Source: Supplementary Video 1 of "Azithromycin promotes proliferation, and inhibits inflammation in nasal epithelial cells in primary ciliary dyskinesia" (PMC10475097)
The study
The authors grow nasal cells, collected by brushing, from healthy donors (wild type, WT) and from patients with primary ciliary dyskinesia, an inherited disorder of motile cilia (mutations in DNAH5, DNAH11 or CCDC39). They measure cytokine release and basal cell growth, with or without bacterial lipopolysaccharide and the antibiotic azithromycin.

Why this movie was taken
It is a check on the cultures. Basal cells were grown at an air-liquid interface for 21 days to form a multi-ciliated epithelium, then examined by high-speed video microscopy before treatment. This file is the WT sample; the other three videos show the patient genotypes. Two WT donors were used; which one is shown is not stated. Single greyscale transmitted-light view, with no fluorescent marker described and black side borders. No structures are labelled; the round objects in the field are not identified. Frame rate, playback speed and scale are not given.

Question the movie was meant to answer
Are cilia present on the cultured WT cells, and what movement, if any, do they show?

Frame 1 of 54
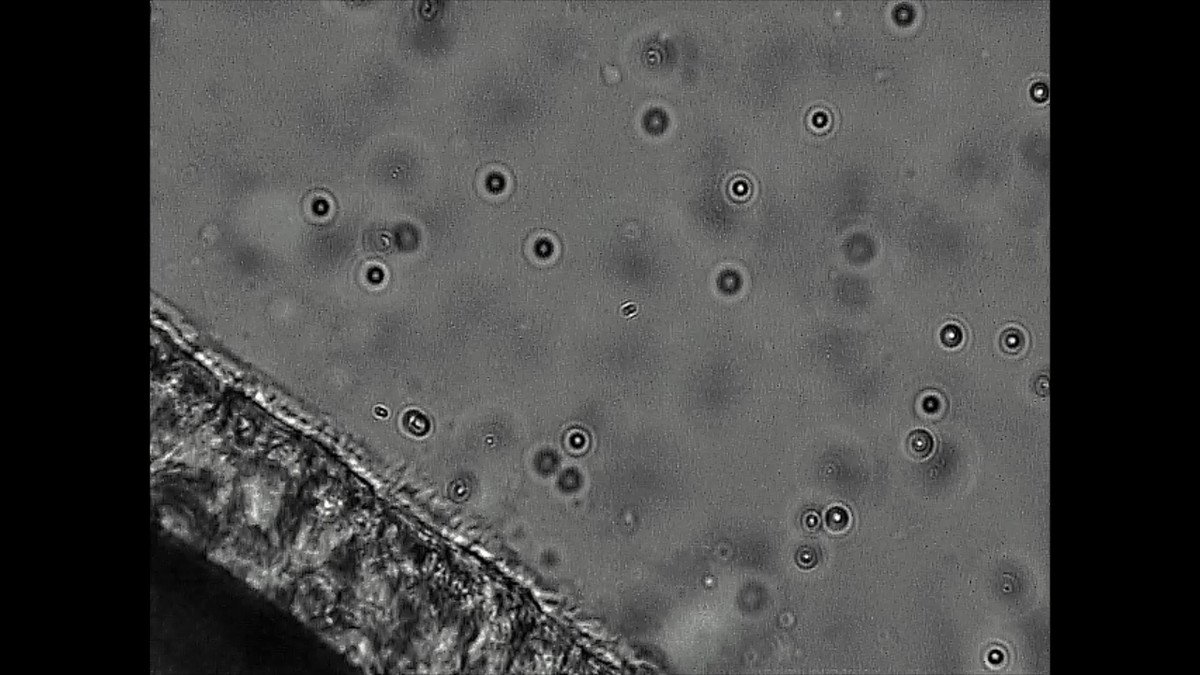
The airway lining is seen edge-on, as a sheet of cultured WT nasal epithelium with its ciliated apical face turned toward open fluid. In such cultures, basal cells exposed to air differentiate into multiciliated and secretory cells, and each multiciliated cell builds many cilia on basal bodies docked under its apical membrane. Each motile cilium has a 9+2 microtubule core. ATP-driven dynein arms slide neighbouring doublets, and the cilium's internal links turn that sliding into bending; coordinated, asymmetric strokes then move fluid and mucus. The patients' mutations hit this machinery: DNAH5 and DNAH11 encode outer-arm dynein heavy chains, and CCDC39 helps set the spacing of inner arms and their regulators. This WT sample therefore tests whether the culture method itself yields cilia that work.

The culture has made cilia: a nearly continuous fringe lines the apical border, and fine, slanted hairs stand out individually partway along it. The sharp line beneath them is probably the apical membrane with its basal body layer. Below it, the tissue is several cell widths deep, with some elongated profiles, consistent with a pseudostratified epithelium. Beating cannot be judged from one frame, since slanted cilia could be mid-stroke or still. The unidentified round bodies in the fluid, perhaps shed cells or debris, could reveal flow if they drift.

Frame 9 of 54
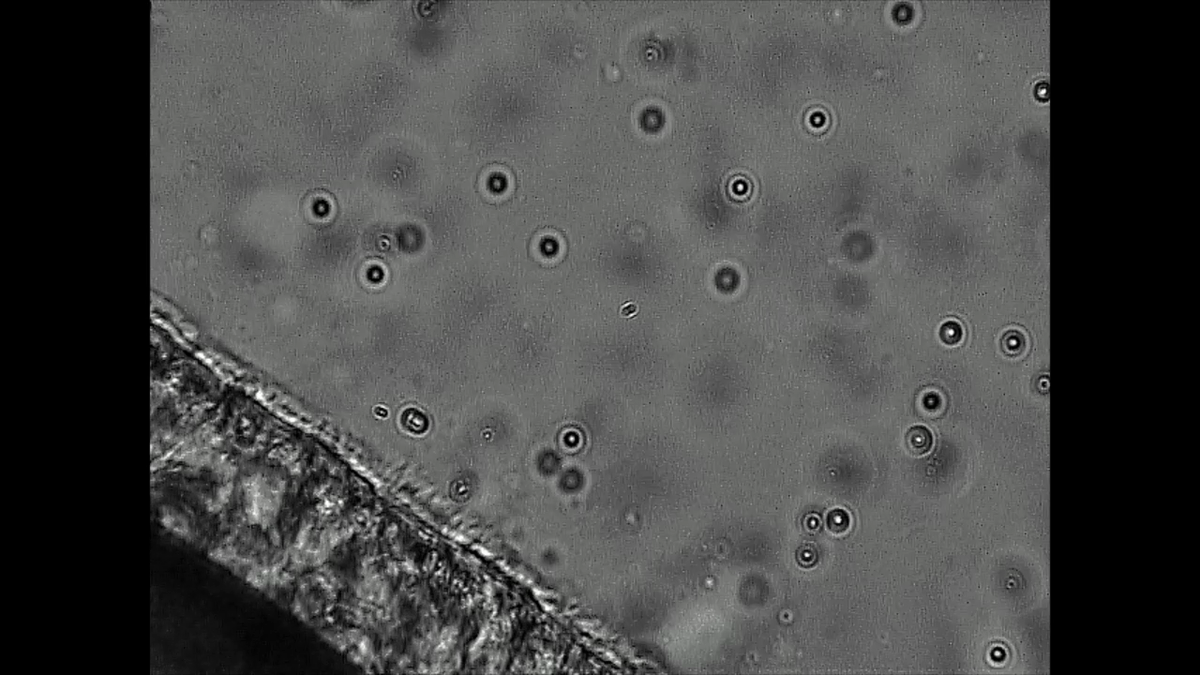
Ciliary movement is patchy, and no stroke can yet be traced. Most of the fringe, including the slanted hairs that stand out singly, keeps its posture; a sway of a few per cent of hair length would have shown. Two places differ. A short stretch of dense fringe beside those hairs changes its fine pattern from image to image without order, about twice as much as the fringe around it, while the tissue beneath stays quiet. Small, quick strokes sampled too sparsely could do this. Farther along the border, beyond the body at the cilia tips, a small tuft changes posture more gradually, and one hair stands out more clearly by frame 9.

The fluid shows no directional transport. The suspended bodies shift by only a fraction of their own width and in different directions, and those just beyond the tips are not swept along the surface. That scatter fits Brownian jitter, and the whole specimen also trembles slightly. It does not rule out beating, since a few cells with short or uncoordinated strokes move little net fluid. Each image is stored twice, so this interval holds only five moments.

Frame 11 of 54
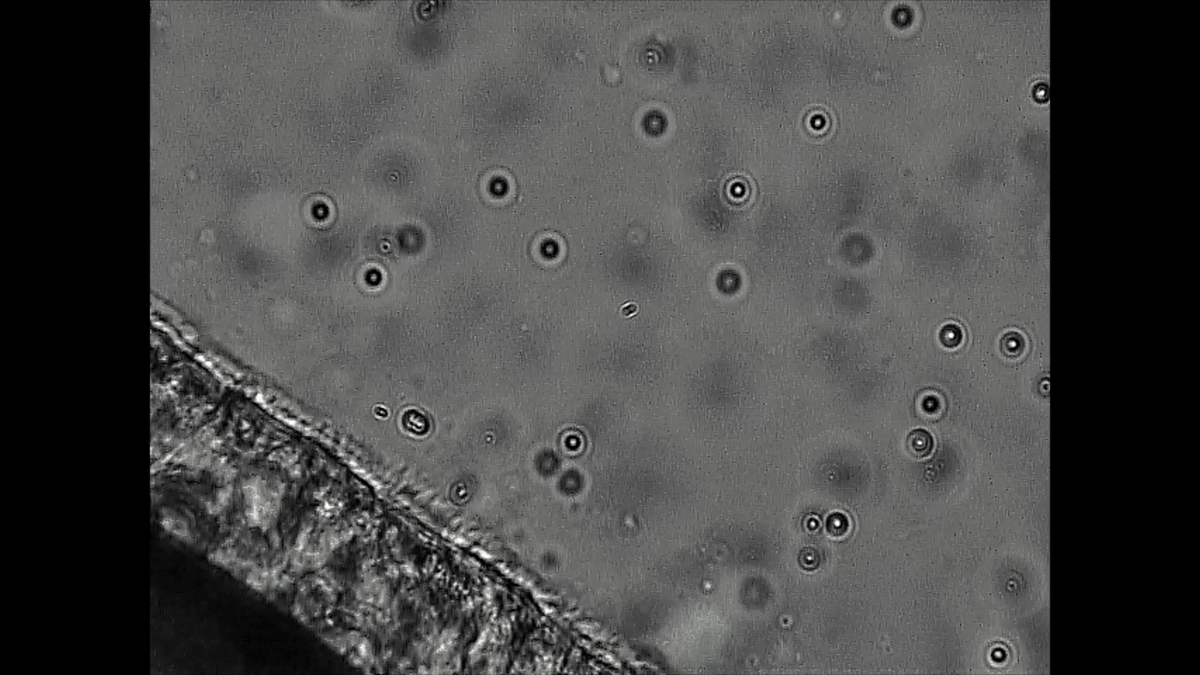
The whole specimen slips slightly, and the fluid does not flow over the cells. Most suspended bodies, near and far from the cilia, move obliquely toward the tissue side by about a tenth of their width, but the apical border and the tissue beneath make the same move. Measured against the epithelium, the bodies are left with small individual scatter and no shared direction. This is therefore a shift of the preparation under the microscope, not ciliary pumping, settling or convection. Two small capsule-shaped marks do not follow the slip, so they probably sit in the optics rather than in the specimen.

The standing hairs keep their posture once the slip is allowed for. The dense stretch beside them again differs in fine pattern, and the tuft farther along changes slightly, its outward hair still raised. Both changes are confined to cilia while neighbouring fringe stays still, so focus is a poor explanation. Frame 10 repeats frame 9, so these are two moments, too few to reveal a stroke direction or rhythm.

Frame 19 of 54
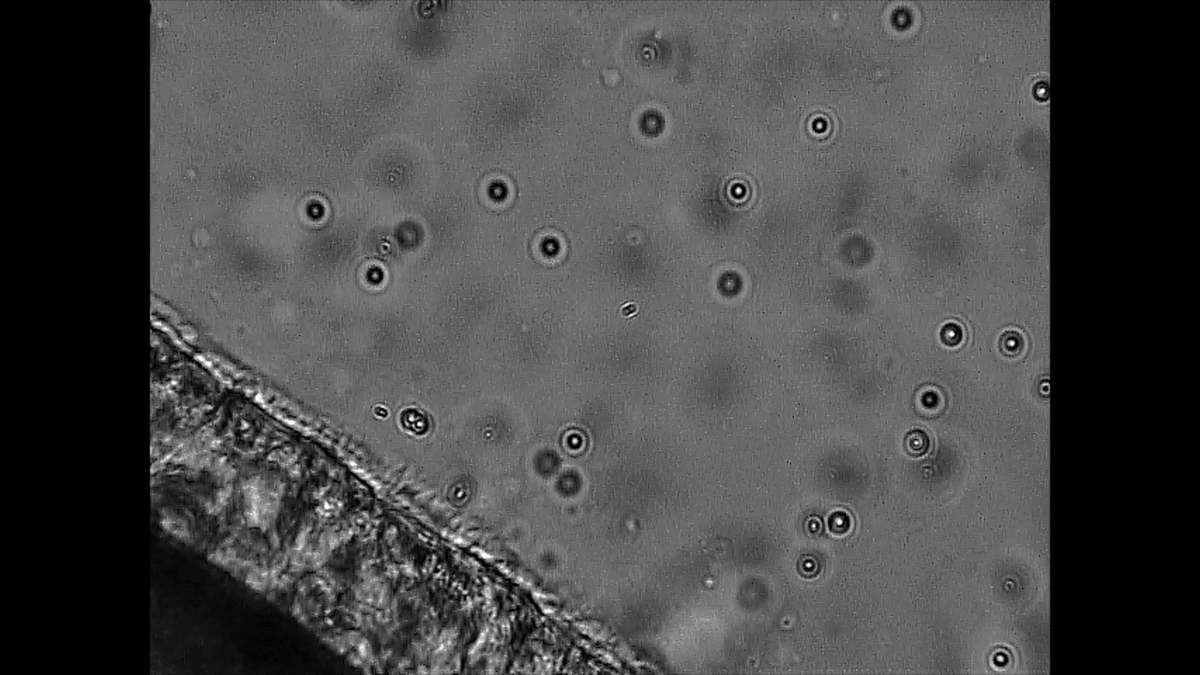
The tuft farther along the border changes posture: the hair that stood outward at frame 11 lowers through frame 15 and lies closer to the surface by frame 19. Successive images look related, so this is a slow change, not a resolved beat cycle. The dense stretch beside the standing hairs behaves differently: its pattern is redrawn in every image with no memory of the one before, as small strokes quicker than the sampling would do. The standing hairs keep their slanted array throughout.

The fluid moves without a shared direction: neighbouring suspended bodies shift by a fraction of their width along different paths, which fits thermal jitter. The body at the cilia tips barely shifts, so no transport along the apical surface is visible here.

The larger granular body just above the fringe stays in place while its bright interior changes from a bar to separate spots, probably by turning or shifting in focus. Thermal rotation or local stirring could turn it.

Healthy nasal cilia beat about 11 to 12 times per second at room temperature (PMC8305583), so whole strokes could fall between widely spaced images. The flickering stretch is a candidate for beating; the standing hairs are not.

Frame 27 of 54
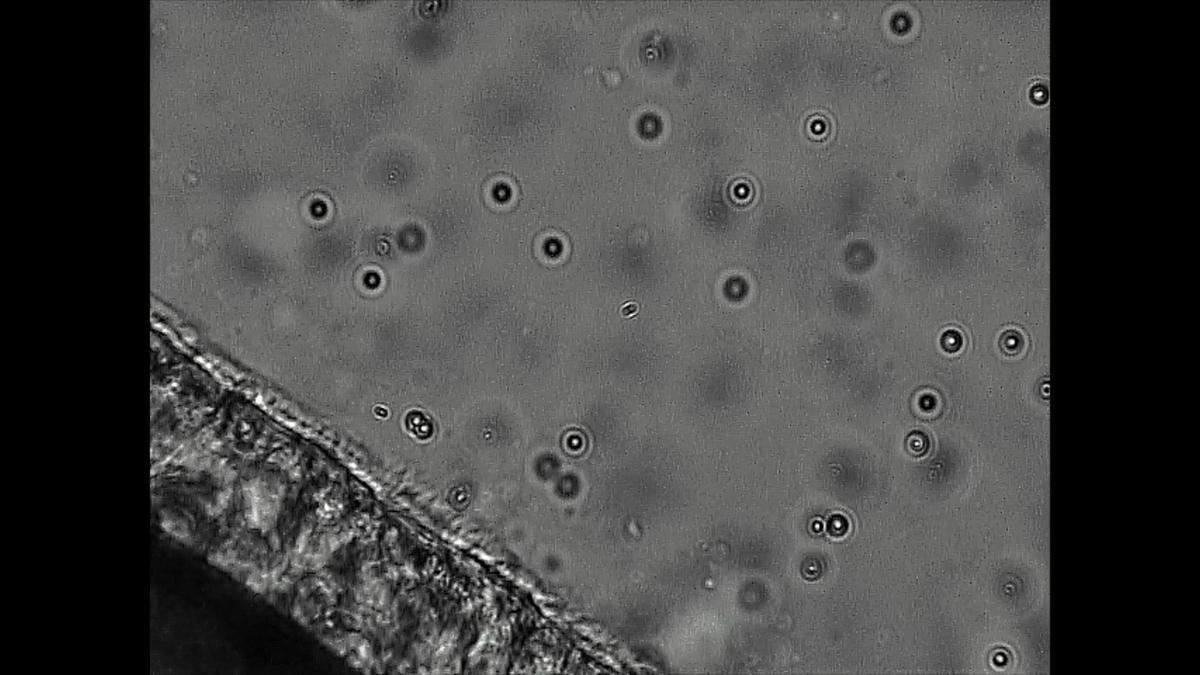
The standing hairs still show no stroke: they keep the same slant once slips of the whole specimen are allowed for. Sparse sampling would hide the order of strokes, but large beats should leave cilia caught in varied postures, unless images happened to match the beat. The dense stretch beside them does keep changing pattern from image to image, so small, quick movement there remains the best reading. The tuft farther along stays low and changes only modestly.

The fluid again goes nowhere relative to the cells. Many suspended bodies creep toward the tissue side, but the epithelium moves by a similar amount, and what remains is individual scatter. The granular body above the fringe advances gradually by a fraction of its width, mostly along the apical surface, and its interior changes again as if it is turning. Local stirring could do this, but the move is within the range of the other bodies' scatter, and the one at the cilia tips barely shifts, perhaps held among the hairs. Thermal motion explains this better than coordinated ciliary transport.

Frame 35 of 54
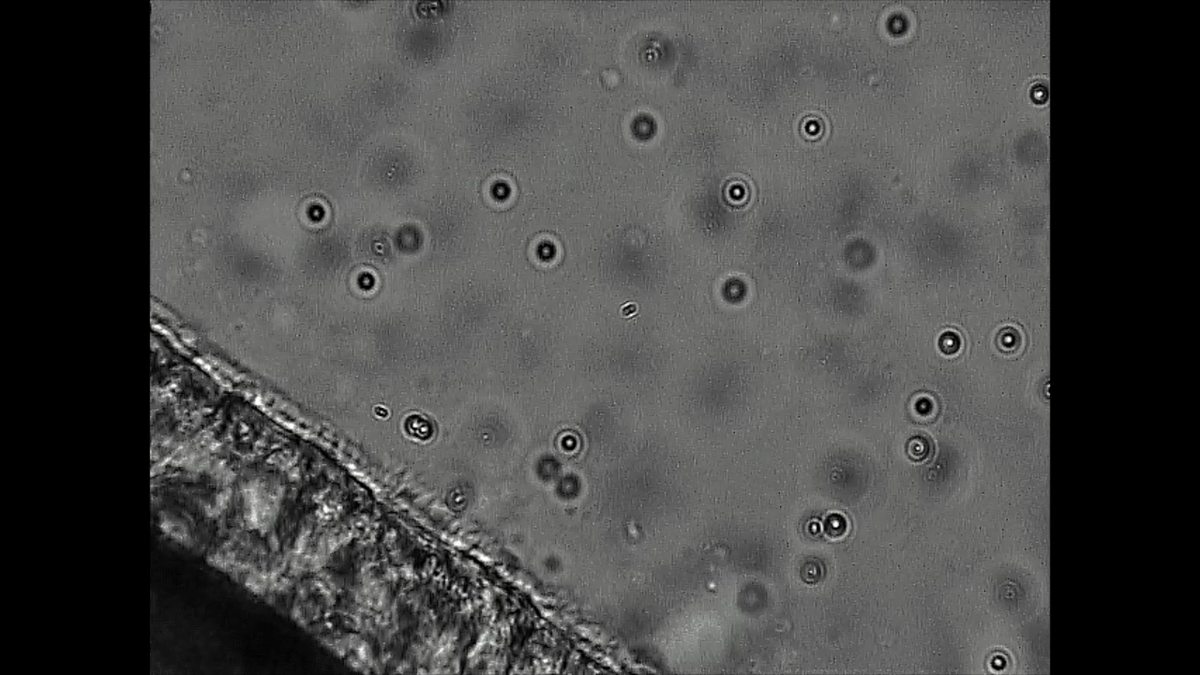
The fluid now drifts slowly relative to the cells, for the first time in this movie. Most suspended bodies creep toward the apical surface and slightly along it, away from the tuft's end of the border; roughly half of their apparent approach is the specimen slipping, and the rest, well under a tenth of their width, is real displacement within the fluid.

Its source is unclear. Beating cilia can draw fluid toward an epithelium and drive it along the surface, but an out-of-focus pair near the tissue does not share the motion, and the body among the cilia tips shifts only slightly. Settling or convection remains as likely. The granular body above the fringe stays near its place while its bright spots rearrange, which fits turning by thermal motion or weak local stirring.

The tuft farther along makes a forked, low shape near frame 29, then looser and more raised strands by frame 35, with neighbouring cilia unmoved. The dense stretch beside the standing hairs goes on flickering, and those hairs keep their slant. Some cilia therefore move, but no complete stroke is demonstrated.

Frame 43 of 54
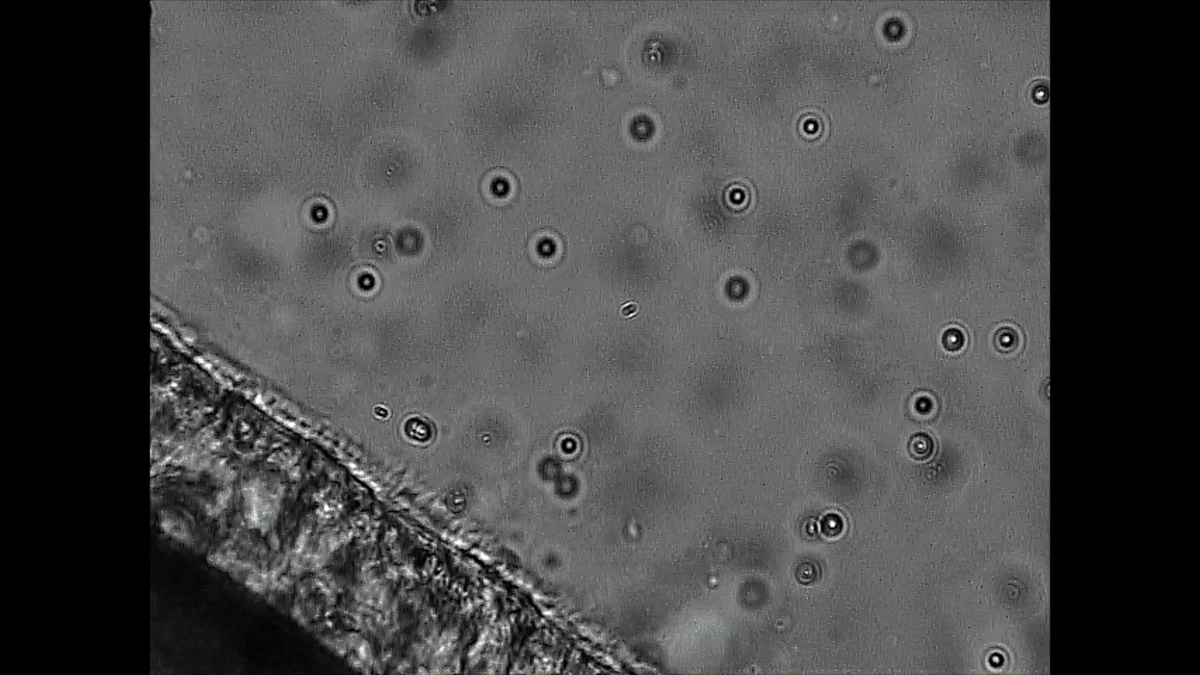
The tuft farther along the border makes its largest change so far: its strands look faint and spread near frame 39, and a new outward posture appears by frame 43. The standing hairs nearby do not change, so this belongs to the tuft, although its strands may be leaving and re-entering focus as they move. The dense stretch beside the standing hairs continues to flicker without order, and no power or recovery stroke can be distinguished in either place.

The fluid has no common direction: neighbouring suspended bodies shift by a fraction of their width, some toward the epithelium and others away or sideways, while the whole specimen slips back slightly. Thermal motion accounts for most of it. The drift seen by frame 35 does not clearly continue, whereas steady ciliary pumping should give a persistent bias, strongest near the tips.

Near the tissue, the granular body edges slightly closer to the cilia and its bright spots regroup into a bar, probably by turning. The body at the tips also edges a little inward and is not carried along the surface. Weak or uncoordinated strokes could stir locally; effective transport is not seen.

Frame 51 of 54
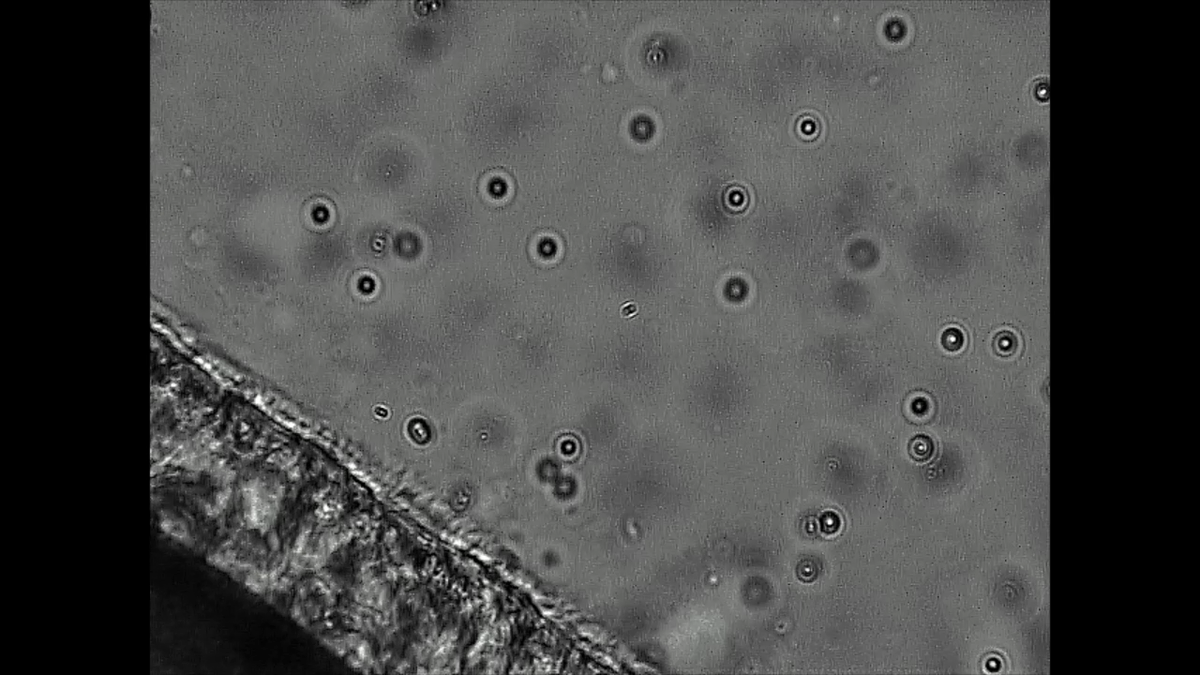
The tuft farther along the border opens: a compact spot at frame 45 gives way to several fine, fanned strands by frames 47 to 51, while the standing hairs nearby hold their slant. These cilia, or a loose strand among them, are moving, but the change wanders and does not repeat as a beat cycle would if it were well sampled. The dense stretch beside the standing hairs still flickers from image to image.

The body resting at the cilia tips edges outward late in the interval and equally far along the surface, by about a tenth of its width each way, and its outline softens, as if it is also leaving focus. A local push by cilia is possible, but so small a move also fits thermal motion of a loosely held particle.

The granular body stays above the fringe while its outline narrows and its spots merge into an oblique bar. It is therefore probably not spherical and is rolling, perhaps a shed cell, turned by thermal motion or weak shear. Elsewhere the bodies scatter without a clear shared drift.

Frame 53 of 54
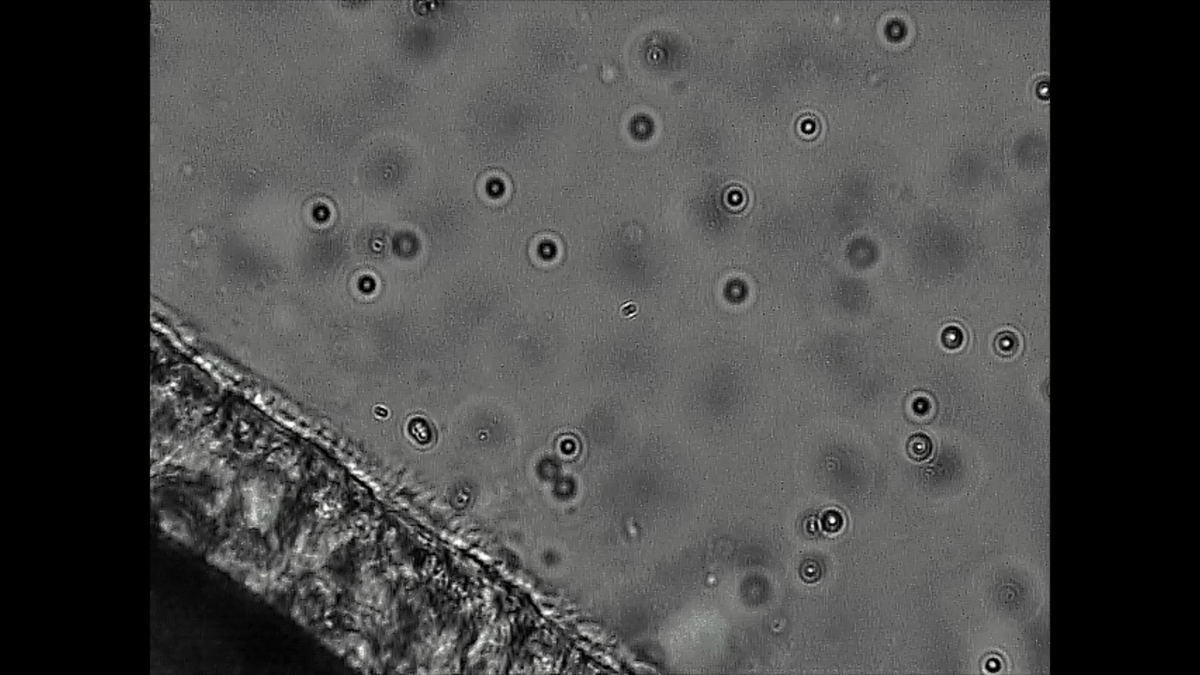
The fluid shows thermal-looking scatter, with no transport along the cilia. Frame 52 repeats frame 51, so this is one step: neighbouring suspended bodies shift by a small fraction of their width, some away from the tissue, some toward it and some sideways.

The body at the cilia tips creeps a little farther outward, by about as much as any free body jitters in one step, and its interior spots regain contrast. That neither shows nor excludes a push by cilia; a loosely held particle wobbling in and out of focus is enough. The granular body broadens and its bar breaks into spots again, so it keeps turning with hardly any travel.

The tuft keeps most of its fanned posture, with small changes, while the dense stretch beside the standing hairs is redrawn as much as in any earlier step. The standing hairs hold their slant. The WT culture has built a ciliated surface in which a few cilia move, one group quickly and one slowly, but no complete stroke is resolved and most of the visible fringe is still.

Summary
Multiciliated airway cells clear mucus with arrays of 9+2 cilia, whose dynein-driven strokes, when coordinated, push fluid along the apical surface. This WT culture has differentiated far enough to build such an array: a nearly continuous fringe lines the apical border of a tissue several cells deep. Movement within it is patchy. The slanted hairs that stand out singly stay still throughout. A short stretch of dense fringe beside them is redrawn in every image without order, about twice as much as the fringe around it. A small tuft farther along changes posture slowly: its raised hair lowers by frame 19, its strands loosen by frames 35–39, and a fan opens by frames 47–51.

The suspended bodies diffuse: their scatter grows steadily with time, as in thermal motion. Much of their apparent drift is the whole specimen slipping, tissue included. Relative to the cells, a small net approach remains, about a fifth of a body's width over the movie and clearest in frames 27–35. It is not stronger near the cilia, and no net transport along the surface results, so settling or convection explains it at least as well as pumping. The granular body turns repeatedly and hardly travels. Each image is stored twice, giving 27 moments, and no clock is available, so speeds are unknown.

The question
Cilia are clearly present on the WT cells, and some of them move. The flickering stretch is best read as small, quick beating sampled too sparsely to follow; the tuft bends or sways slowly. Both are local while neighbouring cilia and tissue stay still, which argues against focus or noise. No power or recovery stroke, frequency or coordination can be read, and nothing is carried along the surface. The authors caption the recording as ciliary beating; these frames show it, at most, in small patches. In the study's video labelled CCDC39, by contrast, the fringe changes broadly from image to image, so this kind of recording can reveal movement. CCDC39 defects are known to give stiff, rapid flickering (PMC11274998), so visible motion is not the same as effective beating. This clip proves neither normal beating nor general immotility.

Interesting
Quick flicker and slow sway occur a few cells apart, among still hairs. Cells may differ in maturity or health, mucus may hold the still ones, or preparation may have stopped them; small-amplitude beating also occurs in samples from healthy donors (PMC8305583). I am fairly sure the patches differ, but unsure why. Recording the same border at known frame rate, at 37 °C and after a mucus wash, would separate these.

The body at the cilia tips creeps inward until about frame 45, then partly back out, always within a fraction of its width. Mucus or hairs may tether it, or it may only diffuse nearby. Confidence is low. Comparing its spread with that of free bodies over a longer recording, with mucin staining, would test this.

Two capsule-shaped marks do not follow the specimen when it slips, and marks in the same two places appear in all three patient videos. They are almost certainly dirt in the camera or optics, not bacteria, so they say nothing about infection of the culture. Imaging an empty slide would confirm it.

